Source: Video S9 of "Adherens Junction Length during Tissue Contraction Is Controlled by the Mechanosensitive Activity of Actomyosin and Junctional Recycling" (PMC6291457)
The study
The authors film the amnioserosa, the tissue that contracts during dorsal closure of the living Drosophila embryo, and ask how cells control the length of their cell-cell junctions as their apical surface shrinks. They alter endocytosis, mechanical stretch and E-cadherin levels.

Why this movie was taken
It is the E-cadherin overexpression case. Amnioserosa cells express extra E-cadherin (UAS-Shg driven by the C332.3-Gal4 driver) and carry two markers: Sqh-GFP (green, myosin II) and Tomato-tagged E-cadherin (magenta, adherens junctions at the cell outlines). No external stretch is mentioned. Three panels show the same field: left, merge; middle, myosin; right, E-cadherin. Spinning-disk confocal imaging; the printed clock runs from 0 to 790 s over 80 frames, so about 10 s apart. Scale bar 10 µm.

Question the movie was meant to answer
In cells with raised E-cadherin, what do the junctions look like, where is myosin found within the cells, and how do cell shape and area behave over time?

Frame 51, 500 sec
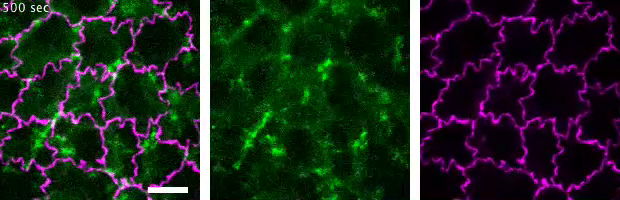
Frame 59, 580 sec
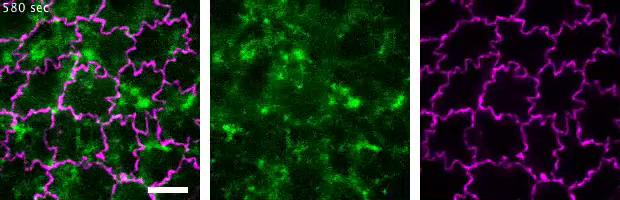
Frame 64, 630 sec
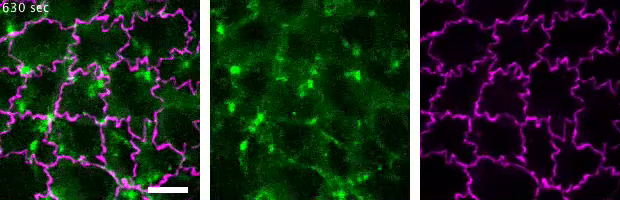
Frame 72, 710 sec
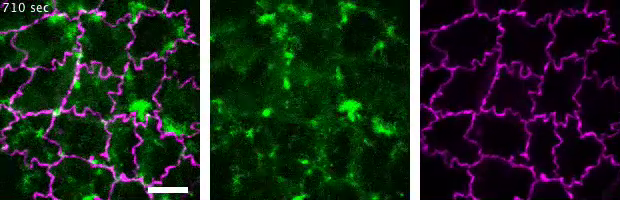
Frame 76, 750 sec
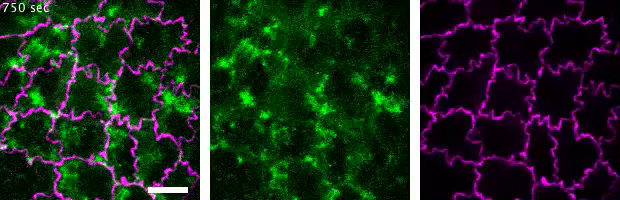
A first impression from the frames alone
Myosin persists at one vertex for about 300 s while apical pulses come and go. Seen: a compact Sqh-GFP spot overlapping E-cadherin is recognisable at this vertex in sampled frames from about 490 s onward. It is especially distinct at 540-560 s and 670-720 s, and weaker but present at 750-790 s; pale overlap is already hinted at near 410-420 s. It spans more than one cycle of the cells around it, whereas most apical foci last tens of seconds. Known: vertices concentrate adhesion and tension in other epithelia. Inference: this may be a stable tricellular or multicellular actomyosin node that anchors borders, hidden by the general picture of transient medial myosin. Alternatives are repeated separate foci at a preferred site, or thicker membrane there.

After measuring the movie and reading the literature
Myosin lingers at one three-cell corner
In fly embryo cells given extra E-cadherin, one cell corner kept the motor protein myosin for at least 400 seconds while pulses came and went, but this is one of only 2 of 24 such corners in the movie, and in one movie of unmodified cells 12 of 21 corners did so.

The amnioserosa contracts by medial myosin pulses that come and go in tens of seconds. With E-cadherin raised, the paper reports ruffled junctions and myosin shifted toward the medial array. The first reader noticed one corner where myosin stays.

The main limit first: the mechanism is untested, and the most tempting one failed its test. Myosin at this corner sits on a 2 µm edge where E-cadherin is visibly thin, as the paper's Figure 4A would suggest. But across 24 vertices, E-cadherin and myosin rise together in 20, and frames with a gap have more myosin in only 2 of 18; wild type gives 17 of 21 and 3 of 11. The other long-lived vertex in this movie lies on a bright E-cadherin clump. So the gap may matter here, but it is not a rule I can show.

What is seen is sound. Myosin at the corner stays above threshold in all of frames 40-80, about 410 s, still present at the end; no random point exceeds 13 of the last 35 frames. Half of all tracked blobs last three frames or fewer. Frame by frame it starts as a diffuse band, is joined by medial foci around frames 52-57, and is compact from about frame 58. This is persistent occupancy; whether the molecules turn over is unknown.

It is also rare in this movie and common elsewhere. Only 2 of 24 vertices reach 300 s here, against 12 of 21 in unstretched wild type, and 20 of 21 in the E-cadherin RNAi movie. Vertices outlast border midpoints: median 90 against 40 s here, 300 against 60 s in wild type, in the same direction at three thresholds and at a matched 20 s interval. One movie per condition, and three borders meeting at a vertex could inflate its run.

The best reading is therefore general retention of myosin at vertices, with this corner a strong example and its local gap a possible contributor. The anchor idea needs ablation, FRAP and vertex markers.

In print, the source paper describes transient myosin at E-cadherin discontinuities (Figure 4A), myosin-filled gaps when myosin activity is low (S4E) and lower junctional myosin on overexpression (Figure 5); I found no vertex lifetimes. Vertex pools of myosin are known in the germband, as are actomyosin-lined gaps at corners. What remains new is modest: a lifetime comparison at amnioserosa vertices, from one embryo per condition.

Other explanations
(a) Myosin held by an E-cadherin-poor gap, about 25% as the main cause at this one site. Against, and decisive for a general rule: E-cadherin and myosin vary together, not oppositely, in 20 of 24 vertices here and 17 of 21 in wild type; gap frames had more myosin in only 2 of 18 testable vertices here and 3 of 11 in wild type; vertices with more gap frames did not last longer (rho -0.39, p=0.06; wild type 0.03); across vertices the correlation is positive (0.42); the other persistent vertex here sits on a bright E-cadherin clump. For, at this site: myosin fills the visible gap, E-cadherin falls as myosin rises (rho -0.38 between the two), and one hand-picked wild-type vertex shows a similar picture. In the automatic test, which uses an 8 px neighbourhood rather than the short edge, even this site gives +0.37 and +0.08 for its two vertices, taken by position to be (13,17,18) and (13,14,17). Gap repair by myosin: one site, no test. (b) Separate foci arriving at a preferred place, about 12%: medial foci do join in frames 52-57 and linking breaks at 51-52, but signal never falls to background and is compact in 58-80. (c) Thicker membrane or bleed-through, about 3%: E-cadherin is low at the myosin peak; no membrane marker. For the second, E-cadherin-bright vertex this rival is not excluded. (d) Edge collapsing to a four-way vertex: length 2.2-2.5 µm to frame 75, about 1.6 µm at the end; length does not predict myosin (rho 0.16, p=0.16).

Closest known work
Nearest opened: PMC6037471 (passages): vertices of the Drosophila germband are enriched for E-cadherin and myosin II, in cycles tied to cell area, with peaks when edge length stabilises. Same: a vertex pool of myosin. Differs: tissue, and cycling rather than persistence over 400 s. PMC6291457 (opened; source): same tissue and markers, myosin at E-cadherin discontinuities, called transient; no vertex lifetimes found. PMC6894751 (opened, passages): Sidekick marks amnioserosa vertices; E-cadherin-poor gaps lined by actomyosin at multicellular corners in the germband, lasting in mutants. PMC13741950 (search entry only): follicle-cell corners and E-cadherin. Left as new: the lifetime of myosin at amnioserosa vertices compared with border midpoints, in one movie of each of two genotypes.

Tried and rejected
My first reading, that low E-cadherin holds the myosin, was tested and failed as a rule: 20 of 24 and 17 of 21 vertices correlate positively, gap frames have less myosin in 16 of 18 and 8 of 11; per-pixel junction correlation also positive, 0.23. Lagged correlation at the site: 0.81 when myosin leads E-cadherin by 150 s, but slow trends at one site; correlation of myosin with the rate of E-cadherin recovery only 0.13. Edge collapse: not supported before frame 76. Some random points in wild type, Rab5DN and RNAi also reach full-length runs, so random points are a weak control there; midpoints are better. First cross-movie script returned nothing, redone in a check. Display-scaled 8-bit video and watershed borders limit all intensity tests.

